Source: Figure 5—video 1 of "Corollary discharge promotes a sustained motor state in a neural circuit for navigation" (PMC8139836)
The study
The authors image calcium in head neurons of moving worms to ask how temperature and movement (forward runs, reversals) are represented between the thermosensory neuron AFD, its main postsynaptic partner AIY, and premotor and head motor neurons. They also remove single neuron types.

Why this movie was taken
It shows one young adult whose RIM interneurons, which connect with premotor interneurons, were killed earlier with light-activated miniSOG. The worm, grown at 25°C, lies between an agarose pad and a coverslip, able to bend but not leave the field, while temperature oscillates. Left: spinning-disc fluorescence, GCaMP6s green (calcium), wCherry red (reference), with labels at the AIY neurite and the AVA, RME, SMDD and SMDV cell bodies. Right: green/red ratio traces for AIY, AVA/E, RMEL/R, SMDD and SMDV, drawn over time. Trace backgrounds: blue-orange, thermal stimulus; green, forward run; red, reversal. About 1.2 volumes per second; the clock runs 0 to 599.05 s; playback is 5x. No scale given.

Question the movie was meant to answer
Without RIM, how does each neuron's activity relate to the temperature oscillation and to the worm's movement state?

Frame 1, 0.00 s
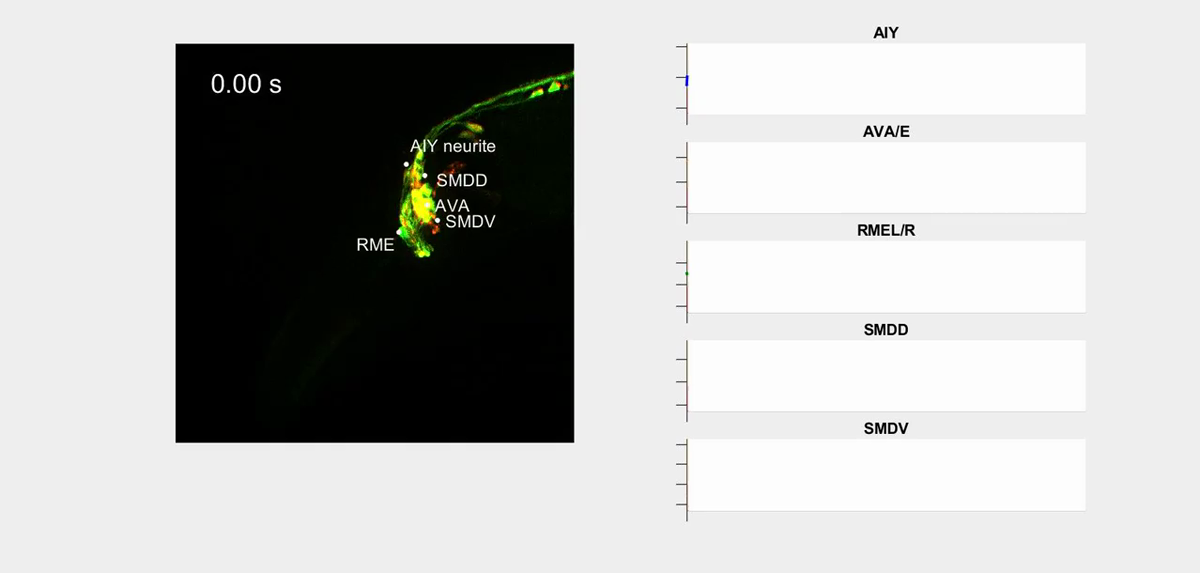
This worm's head circuit turns temperature and ongoing movement into a choice between running forward and reversing. The nerve ring, where the head neurons wire together, crosses the head as a band of labelled processes. The RME body sits on its nose-ward side, the AVA and SMD bodies lie behind it, and a process bundle, probably the ventral nerve cord, runs tailward past more cell bodies.

From other work, AFD senses warming relative to the cultivation temperature and signals to AIY, whose activity favours forward runs. AVA and AVE drive reversals, while RME and the dorsal and ventral SMD motor neurons shape head bending. RIM is linked to AVA and AVE by gap junctions and also releases tyramine, so it could spread movement state through the network. With RIM killed, the experiment asks which neurons still follow temperature, movement or both. If RIM carries movement information back to AIY, AIY's coupling to runs and reversals should weaken.

The traces have only just begun, so neither a calcium response nor a movement state can be read yet. Strong overlapping GCaMP6s and wCherry in the ganglia mainly shows that these neurons carry both reporters; calcium changes must come from their ratio over time. RIM's loss cannot be confirmed from this view.

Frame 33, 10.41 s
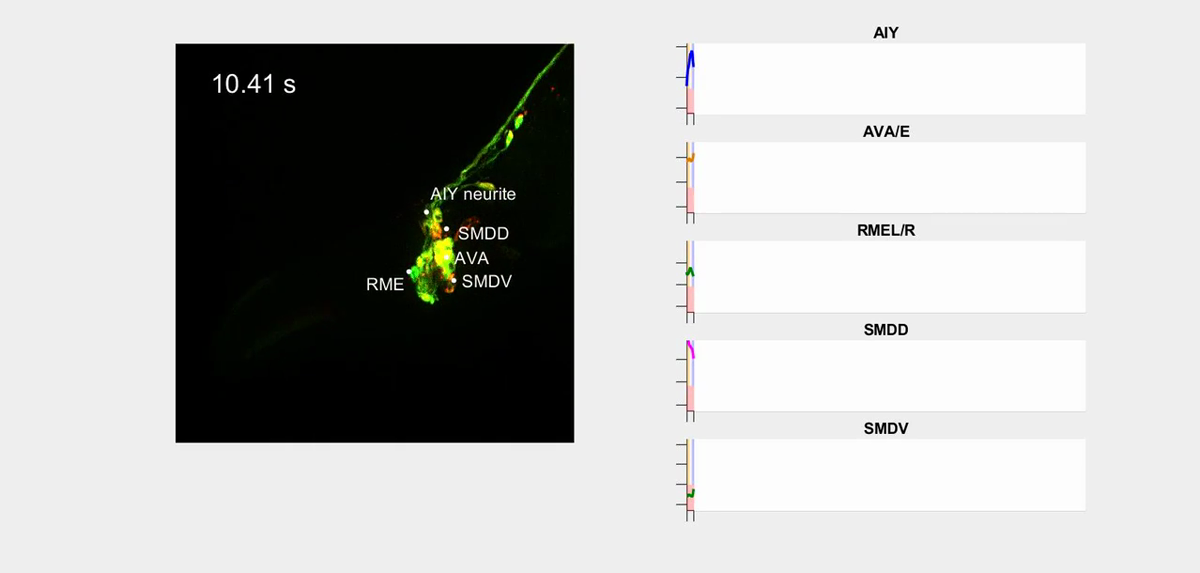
AIY becomes more active while the worm is reversing, the opposite of the run-linked activity described earlier. Its GCaMP6s/wCherry ratio climbs steeply for about 6 s, then turns down and gives back about two thirds of that gain by 10.41 s, although the reversal shading continues. AVA/E starts high and climbs further from about 7 s, as expected if these premotor neurons are sustaining backward movement.

The thermal shading shifts from the warm toward the cool side near AIY's turning point. AFD drive, rising with warming and then fading, could therefore explain AIY's rise and fall without a change in movement. This is what one would expect if losing RIM has freed AIY from a reversal signal, but one partial stimulus cycle cannot establish that.

SMDD starts high and declines, while SMDV stays low with a slight late rise. The neck straightens meanwhile, so the pair may be shifting between dorsal and ventral bending. RME only fluctuates modestly, with no clear link to either variable yet.

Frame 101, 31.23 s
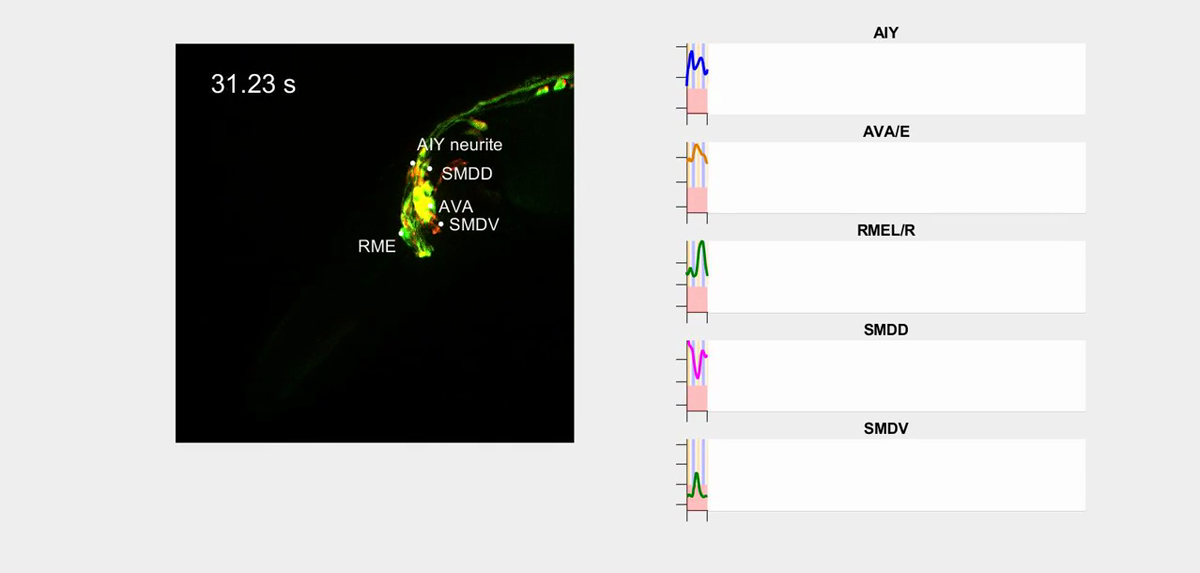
AIY is now following the temperature cycle while the worm keeps reversing. Its ratio troughs near 12 s, climbs to a slightly smaller second peak near 19 s, just before the next cool phase, falls to about 27 s and is rising again by 31 s. AIY thus repeats at about the stimulus period (roughly 15 s) within one unbroken reversal. This strengthens the idea that AFD drive reaches AIY without a reversal signal suppressing it; the smaller second peak could reflect adaptation. With no run yet, run coupling remains untested.

AVA/E rises once, peaks near 14 s, then eases back to its starting level by 31 s, as a slow command for backward movement might, with no matching thermal rhythm.

The motor neurons take turns: SMDV peaks near 13 s as SMDD nears its minimum, then SMDD recovers as SMDV returns to baseline. The neck curves more sharply during this recovery, probably a dorsal bend if the bundle is the ventral cord. RME surges to a peak near 21 s and falls by 31 s, a single transient that could follow the bend or the temperature.

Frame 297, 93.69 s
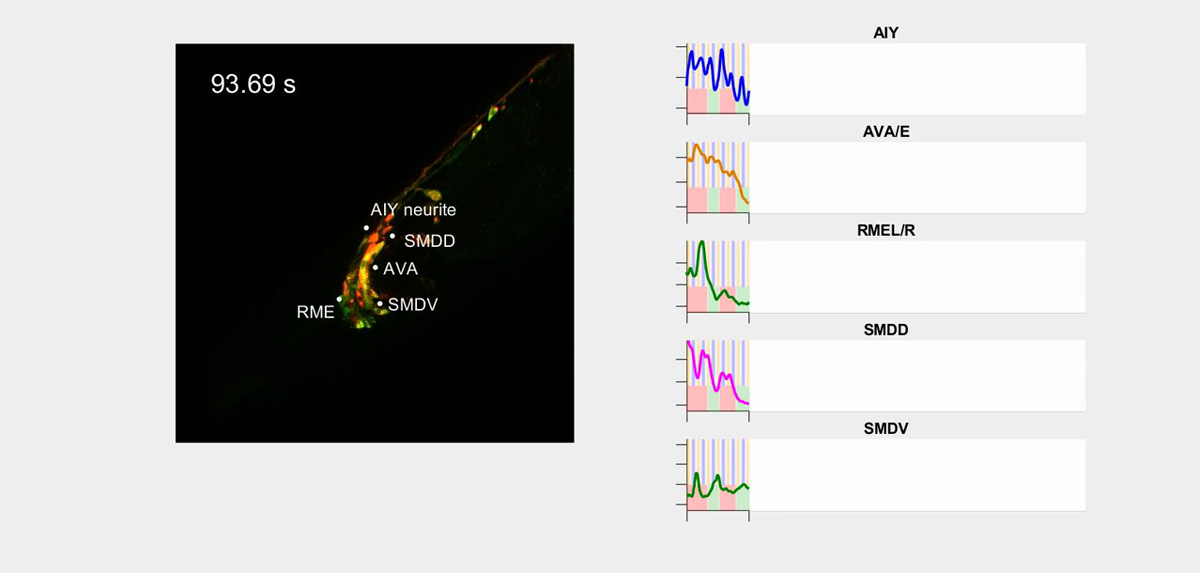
AIY keeps following temperature through both runs and reversals. It peaks about every 15 s (34, 51, 66 and 81 s), at or just before each cool phase, across a run (about 31-47 s), a reversal (to about 74 s) and a second run. The peak near 51 s is as tall as the first, which weakens simple adaptation; later peaks ride on a falling baseline.

AVA/E matches movement only loosely. It stays high through the first run, so my reading of it as a reversal command was too strong. It then sags through the reversal, when it should rise, and collapses only around the second run. The cord processes lose GCaMP6s relative to wCherry at that time, as expected if AVA/E axons contribute. Without RIM's coupling, AVA/E may switch less sharply, but only a control could show that.

SMDV peaks in the first run as SMDD bottoms out; SMDD partly recovers during the next reversal and neck curvature, then falls while SMDV rises modestly. RME falls through the first run, stays low in the second and has only a small bump in the reversal between, so temperature is an unlikely driver.

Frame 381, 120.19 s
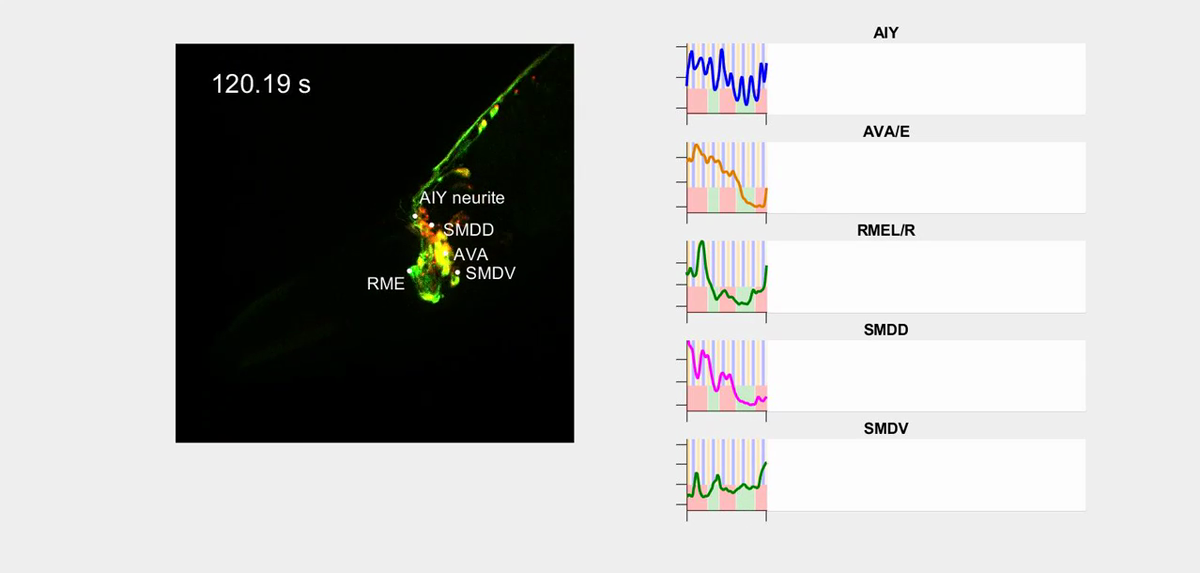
The reversal circuit switches on strongly, but very late. The run ends near 100 s, yet AVA/E stays at its minimum for about 15 s more, then climbs steeply from about 115 s. The AVA body and cord processes gain GCaMP6s over wCherry together, supporting the idea that AVA/E axons contribute to the cord signal. This restores some of AVA/E's link to reversal. The lag is too long for GCaMP6s kinetics, so the worm is backing up for many seconds without AVA/E rising. Missing RIM coupling might delay AVA/E recruitment, but an intact worm in the same study, at constant temperature, also shows AVA/E lagging reversal twice, by about 8 and 17 s.

AIY keeps its thermal rhythm across the switch, peaking near 96 and 111 s and climbing again by 120 s. Its baseline and peak are higher in the reversal than in the preceding run, contrary to run-linked excitation.

SMDV climbs to its highest level so far while SMDD recovers only slightly, and the head starts bending away from the presumed ventral cord, so probably dorsally. RME rises modestly late in the run, holds, then surges alongside AVA/E and SMDV, well after the reversal began, so head bending is a better candidate driver than reversal onset.

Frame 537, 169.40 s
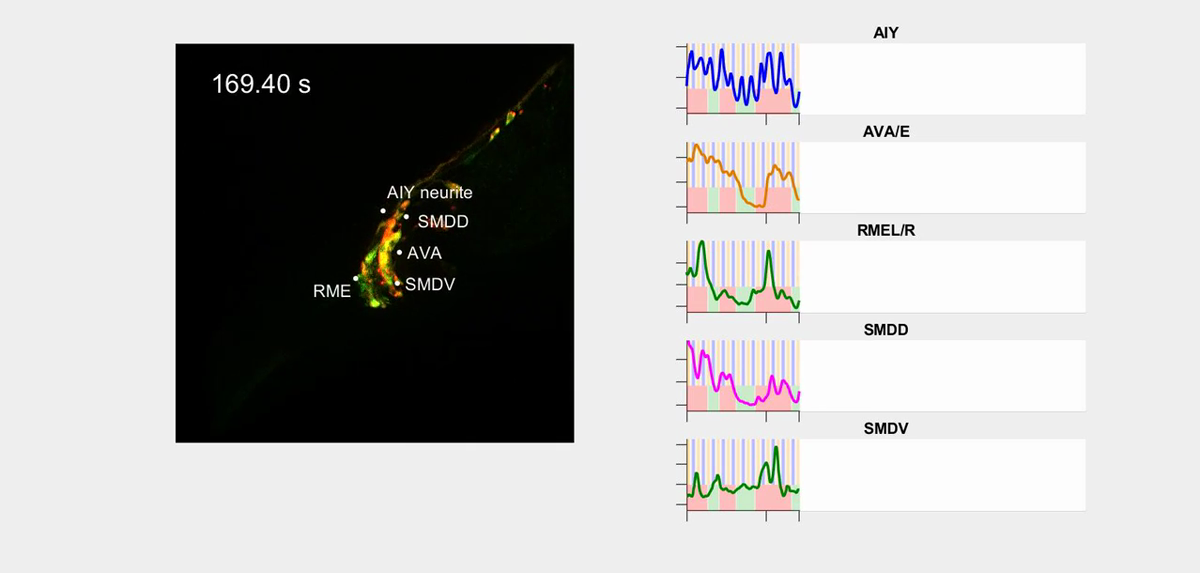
AVA/E now tracks movement more closely. It keeps climbing to a peak near 132 s, stays raised through the reversal and falls to near its minimum within about 13 s of the switch to a run at roughly 157 s. Its shutdown shows no long lag, and the cord processes lose GCaMP6s relative to wCherry with it.

AIY keeps its thermal rhythm, with tall peaks near 123 and 141 s. The next, near 154 s, is only a shoulder, before the deep trough in the run at 162 s. Its slow baseline again resembles AVA/E, through shared state input or signal from neighbouring nerve-ring processes.

RME peaks near 122 s and collapses mid-reversal, so it marks a transient, not sustained backward movement.

SMDV and SMDD alternate (about 119, 129, 134 and 144 s), probably driving opposite head bends, although this cycle resembles the thermal period. The neck bends away from the presumed ventral cord around the SMDD peaks, including the bend that began near 120 s, and straightens near SMDV's second peak, which fits a dorsal action of SMDD.

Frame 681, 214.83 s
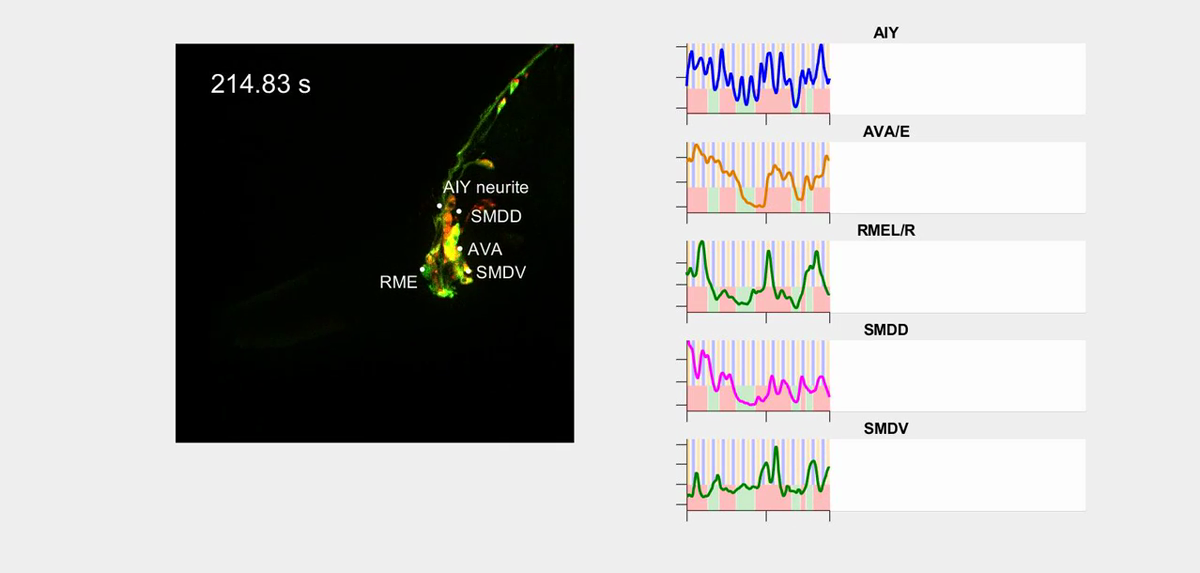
The reversal circuit re-engages in two steps. AVA/E rises from its minimum through a brief reversal (about 171-178 s), sags during the short run that follows (to about 189 s), then climbs through the next reversal to a peak near 209 s, its highest level since early in the recording. This supports movement coupling without RIM, though the rise remains gradual. The cord gains GCaMP6s over wCherry in step with the first rise, between about 172 and 177 s, which fits AVA/E axons contributing to it.

AIY's thermal rhythm is briefly weak and irregular, with small peaks near 173 and 182 s, before it reaches one of its tallest peaks near 200 s, in reversal. That again argues against backward movement suppressing AIY.

RME starts climbing late in the first run, continues through three switches and peaks near 194 s before falling mid-reversal, so reversal onset alone cannot explain it.

SMDV peaks near 189 s, SMDD near 202 s, and SMDV then rises again. The neck is bent from about 195 to 203 s as SMDD takes over, but is straighter by 208 s with SMDD still raised, so bend and SMDD activity match only loosely.

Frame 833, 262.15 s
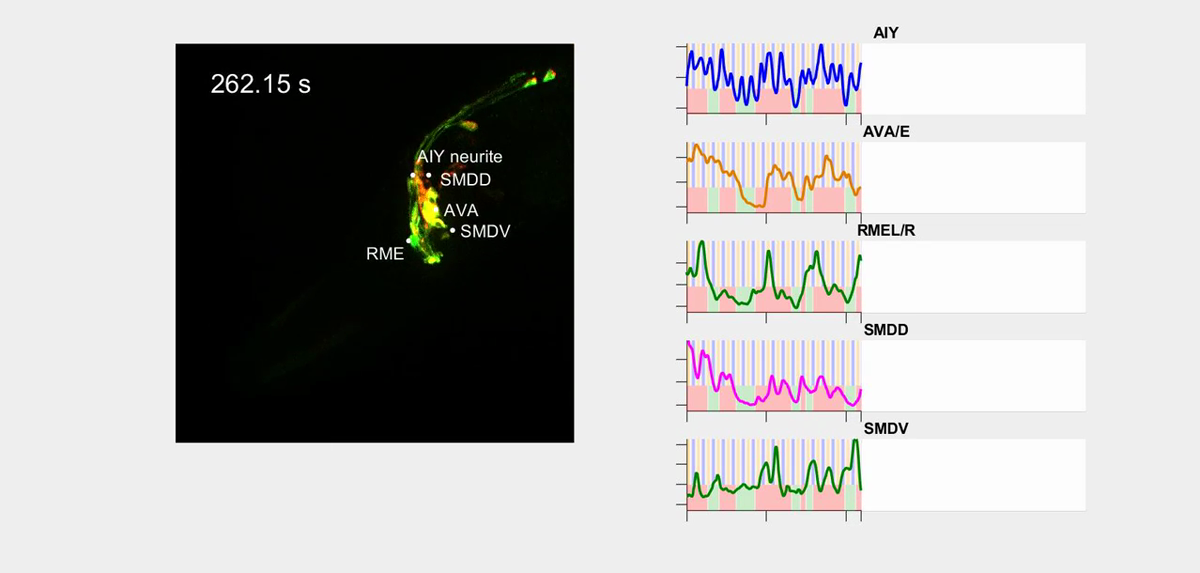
The worm passes from reversal into a short run (about 238-253 s) and back, and AVA/E only partly follows. It sags mid-reversal after its peak, holds an intermediate level across the switch, then drops to a trough near 253 s. The AVA body and cord processes lose GCaMP6s relative to wCherry at that trough. By 257 s the cord has regained it while AVA/E has barely begun its slow rise, suggesting that other axons also contribute.

AIY keeps its thermal rhythm, but reaches one of its deepest troughs near 238 s, about when the run starts, before peaking near 245 s within it. This trough begins before the switch and fits neither simple run excitation nor reversal suppression.

RME climbs through the run and peaks near 259 s, about 6 s after reversal resumes; as near 194 s, its rise starts before the reversal.

SMDV surges to its tallest peak, near 253 s, while SMDD is minimal. The neck, fairly straight then, bends sharply by 262 s as SMDV collapses and SMDD rises, as expected if the pair drives opposite bends.

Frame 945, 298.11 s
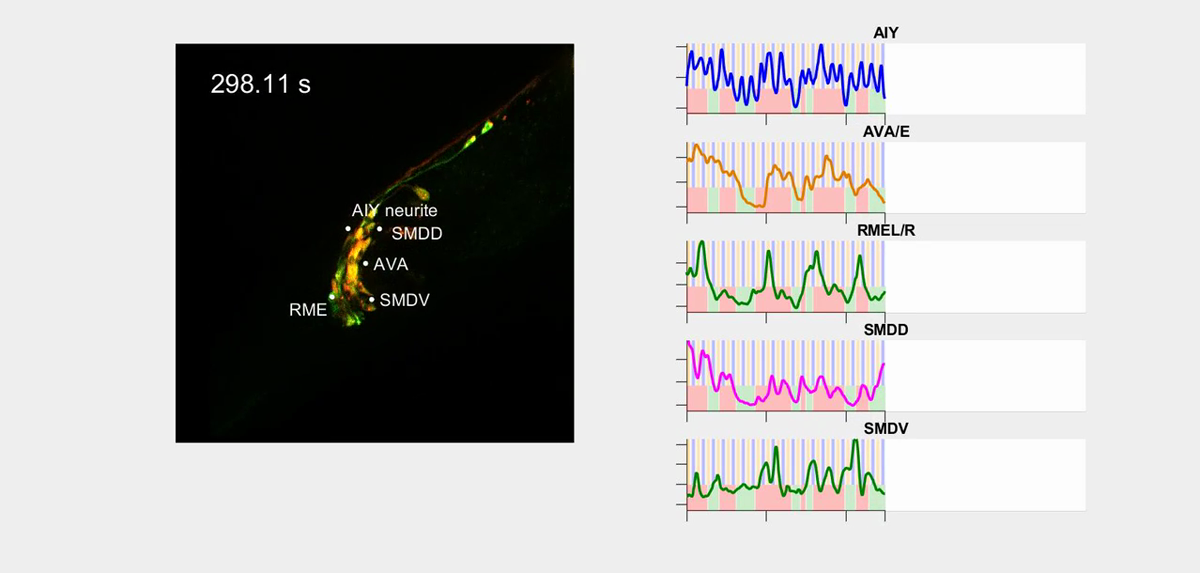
AVA/E now follows movement closely. It climbs through the reversal, peaks at about the switch to a run near 273 s, and declines through the run to near its minimum by 298 s. The AVA body loses GCaMP6s relative to wCherry by then. Two cord strands are clearly separate, as they were around the 110 s minimum: one turns wCherry-dominated, probably carrying AVA/E axons, while its neighbour keeps its GCaMP6s. That supports the idea that other axons contribute to the cord signal.

AIY continues its thermal rhythm across the switch, with similar peaks near 262, 277 and 292 s, although AVA/E falls steadily. Their slow baselines therefore need not move together.

RME collapses from its 259 s peak before the run starts and stays low, rising only slightly at the end, so it again marks a transient.

SMDV rebounds as the neck straightens near 272 s, then subsides as the neck bends again. SMDD then surges to its highest level since the first half minute, yet the neck is less bent at 298 than at 286 s. This weakens my pairing of SMDD with that bend.

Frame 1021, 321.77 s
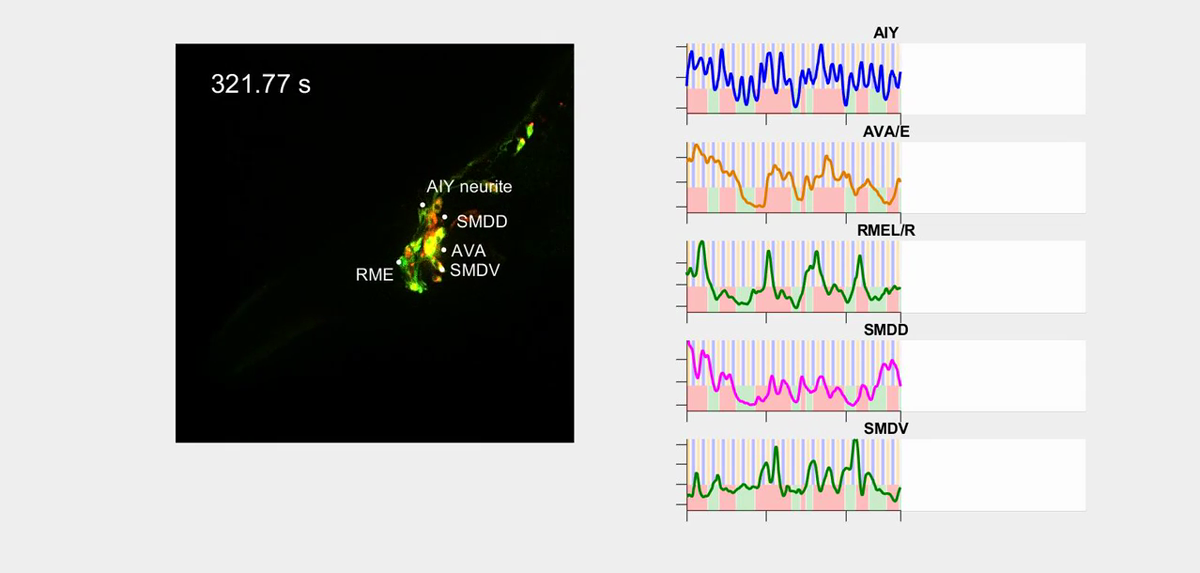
The reversal circuit re-engages late again. The run ends near 300 s, but AVA/E stays close to its minimum until about 307 s and then climbs to an intermediate level by 318 s, a second delayed recruitment, though shorter than the 15 s lag that began at 100 s. The wCherry-dominated cord strand gains GCaMP6s over about 310-315 s as the AVA body brightens, which supports its carrying AVA/E axons. The cause of the lag, perhaps missing RIM coupling, still needs a control.

AIY holds its thermal rhythm through the switch: it troughs near 298 s, peaks near 309 s in early reversal, dips near 316 s and rises again, while AVA/E moves separately.

RME rises only modestly and never surges, so neither reversal onset nor AVA/E recruitment is sufficient to drive its transients.

SMDD keeps high, with peaks near 296 and 310 s. The first goes with a moderate neck bend that relaxes while SMDD is still high, the second with a sharp one near 314 s. The neck then straightens as SMDD falls and SMDV recovers from a low, partly restoring the SMDD-bend pairing.

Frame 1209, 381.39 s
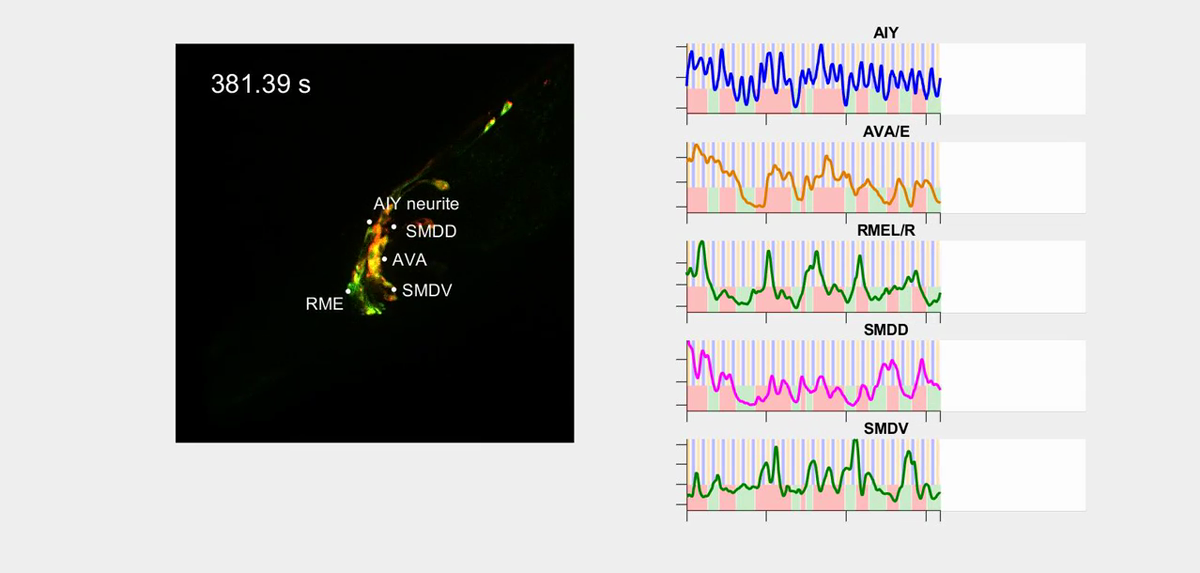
The reversal circuit now switches on without the long delay seen after 100 and 300 s. AVA/E peaks near 319 s, as the reversal gives way to a run, falls to a trough at the run's end near 336 s, and rises again within about 2 s of the next reversal's start. It holds an intermediate level, then falls through the run beginning near 360 s. Late recruitment is therefore not an obligatory result of losing RIM. The presumed AVA strand is wCherry-dominated at 332 s and again by 381 s, with more GCaMP6s between.

AIY keeps oscillating about every 15 s across all three states, with fairly similar amplitude, so temperature still dominates its activity.

RME climbs modestly through the run, peaks about 6 s into the reversal and falls before that reversal ends, as it did near 259 s.

SMDV surges during the run while SMDD is low and the neck fairly straight. They then swap: the neck bends sharply near 351 s as SMDD rises, but straightens by 361 s while SMDD has fallen only part way. SMDD may help start the bend rather than hold it, though slow reporter decay would look similar.

